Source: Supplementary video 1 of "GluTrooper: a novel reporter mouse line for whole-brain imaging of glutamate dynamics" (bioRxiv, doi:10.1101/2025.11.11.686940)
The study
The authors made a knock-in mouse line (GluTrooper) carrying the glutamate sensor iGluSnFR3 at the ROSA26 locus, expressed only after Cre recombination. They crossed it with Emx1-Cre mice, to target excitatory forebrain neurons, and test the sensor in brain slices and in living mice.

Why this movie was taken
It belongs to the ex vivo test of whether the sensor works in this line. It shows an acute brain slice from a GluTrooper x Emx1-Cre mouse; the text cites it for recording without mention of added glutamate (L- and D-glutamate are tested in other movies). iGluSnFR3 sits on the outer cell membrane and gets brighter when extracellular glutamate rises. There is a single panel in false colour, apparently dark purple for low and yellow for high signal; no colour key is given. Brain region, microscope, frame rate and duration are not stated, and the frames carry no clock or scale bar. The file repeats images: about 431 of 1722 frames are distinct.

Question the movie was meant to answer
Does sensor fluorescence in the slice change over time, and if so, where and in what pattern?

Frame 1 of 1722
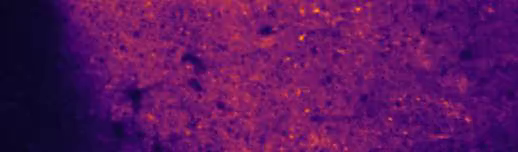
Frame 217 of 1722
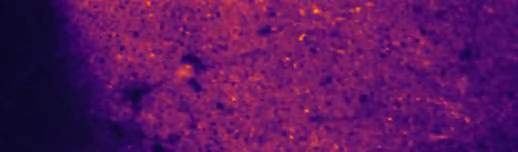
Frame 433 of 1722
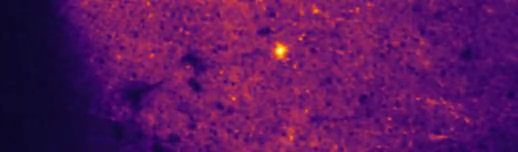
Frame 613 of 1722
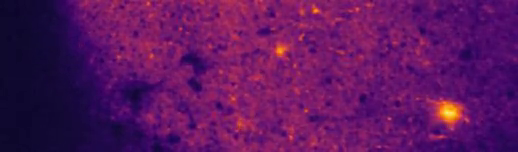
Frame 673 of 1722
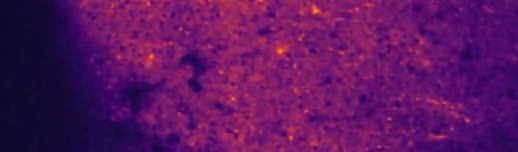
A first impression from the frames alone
A slice with no stated disease or added glutamate produces many plume-like glutamate events. Seen: roughly 140 local patches by my earlier count, most wider than a presumed cell body, rising within one or two new images and fading in place without a wave (345, 613, 681, 797, 1337, 1573, 1693). Known: similar 'plumes' have been described in migraine-mutant cortex and linked to slow astrocytic uptake. Inference: this slice may be showing the same kind of event without a stated mutation. Possible causes are cutting injury, rebound excitability, regional transporter weakness, or glutamate buffering by the sensor. They could also be early signs of tissue that is close to spreading depolarization. Extra sensor buffering would matter to every user of the line.

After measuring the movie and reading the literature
Many brief local glutamate bursts in unstimulated brain slice
In one mouse brain slice recorded without mention of added glutamate, about 140 separate and mostly brief bursts of glutamate-sensor light appeared in patches mostly about the size of a cell body; the source paper already plots two such sites as spontaneous activity, and their cause, including any link to the 'plumes' of migraine-mutant mice, is untested.

The deciding experiments are absent: no TTX, release block, transporter block or non-binding sensor appears in the movies or the source passages read. What follows is therefore about what happens, not why.

In one acute slice from a glutamate-reporter mouse, recorded without mention of added glutamate, local patches of neuropil flash. A signed detector finds 142 brightening and one dimming event; one long event was split, leaving about 139. The detector recovers nearly all synthetic patches of +15 units or more but misses those of +10. Drift and saturation do not explain the events. They stay in place, usually rise within about two sampled frames, and fall to half within another one or two. Many sites are reused, while timing fits a random process.

Two parts of the first report are too strong. The typical patch is about 15 pixels across, roughly 10 um and about one cell body; only about 14 of 142 exceed 20 pixels. And the field is uneven: 101 of 142 events lie in its middle-left part. Most events last under about a second, with one site glowing for 16-25 s; absolute time is loose because two scale bars in Fig. 2B disagree.

The source paper already shows this. Fig. 2B is the same slice, and its two traces match two movie sites. The authors describe spontaneous fluctuations in neuropil patches. In what I read they do not count, size or explain them.

A second slice shows about 20 such events, about 11 before the drug-related step, with only every ninth frame decoded. It is much quieter although also cut, so cutting alone cannot set the rate. One in vivo movie gave one detection where slice density would predict roughly nine, but the detector was not validated there and the display differs.

The nearest known events are glutamate plumes in migraine-mutant cortex, attributed to poor astrocytic clearance, very rare in wild-type mice and inducible by transporter block or strong depolarisation (review). The outline is alike. Slow clearance, the defining mechanism, is not shown: half-decays are near the sampling limit and larger events do not decay more slowly. Sensor buffering may prolong signals but in modelling does not widen glutamate's spread. Spreading depolarisation is not indicated: the rate is flat, although normalised brightness hides any baseline rise.

I favour real focal release promoted by the slice preparation (about 55%), with local spiking and astrocytic release as live rivals. What is left as new is modest: a count, sizes, site reuse and a sparser repeat in a second slice.

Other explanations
1) Action-potential-driven release from locally branching axons or single hyperactive cells (about 20%). For: recurring sites, fast rise. Against: no field-wide synchrony. Needs TTX; untested.
2) Astrocytic release (about 12%). For: astrocyte hotspots and slow inward currents are reported in slices. Against: no astrocyte signal here; in the hotspot study blocking neuronal activity strongly suppressed the spontaneous in vivo signal, leaving slow asynchronous events. Untested.
3) Sensor buffering as the main cause (about 8%; more likely a contributor). For: iGluSnFR competes with transporters and slows uptake. Against: the same model finds no change in the distance glutamate diffuses, and two slices of the same line differ in rate. Needs expression comparison; untested.
4) Tissue near spreading depolarisation (about 3%). For: plumes increase before CSD. Against: flat event rate, no wave in the movie; baseline cannot be assessed.
5) Imaging or processing artefact (about 2%). Against: sign asymmetry 142:1 and the authors' own dF/F traces of two sites. A non-binding sensor was not shown.

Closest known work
Nearest opened: PMC11773941, a review. It describes glutamate plumes in awake FHM2 mice: spontaneous, focal, high-amplitude events attributed to impaired astrocyte clearance of synaptic glutamate, mainly layer 1; very rare in wild-type but inducible by transporter inhibition or strong depolarisation. Same: spontaneous, focal, high amplitude. Differs: in vivo, mutant, cause tested; here slices without a stated mutation and no cause tested. Left as new: only the count, size, recurrence and rate in one slice and a sparser repeat in a second. The primary study could not be opened (a PMC id from memory, PMC7889497, was not in the open collection), so sizes and durations were not compared.
PMC10408042 (opened): plume frequency rises before CSD in wild-type and FHM2 mice; cites the same work.
PMC7255799 (opened): iGluSnFR slows uptake depending on expression; not about spontaneous patches.
PMC10550825 (opened): astrocytic glutamate hotspots in slices and in vivo, with genetic controls.
PMC5114608 (abstract only): raised glutamate fluctuations near amyloid plaques.
PMC5637115 (abstract only): spontaneous astrocytic glutamate release in rat slices measured as currents.

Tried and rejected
Slow clearance of larger events: no relation between area and half-decay (rho -0.09, p 0.30), and amplitude against decay is weak (rho 0.16, p 0.05). Network synchrony: not found. Travelling wave: not found in 5 large events. Approach to spreading depolarisation: rate does not rise. Most events wider than a cell body: not supported. Folding repeated frames in blocks of four: no clean duplicates after recompression, so widths are in file frames. Video 2 as baseline control: unusable. Exact calibration: prevented by unequal 5-s bars in Fig. 2B.

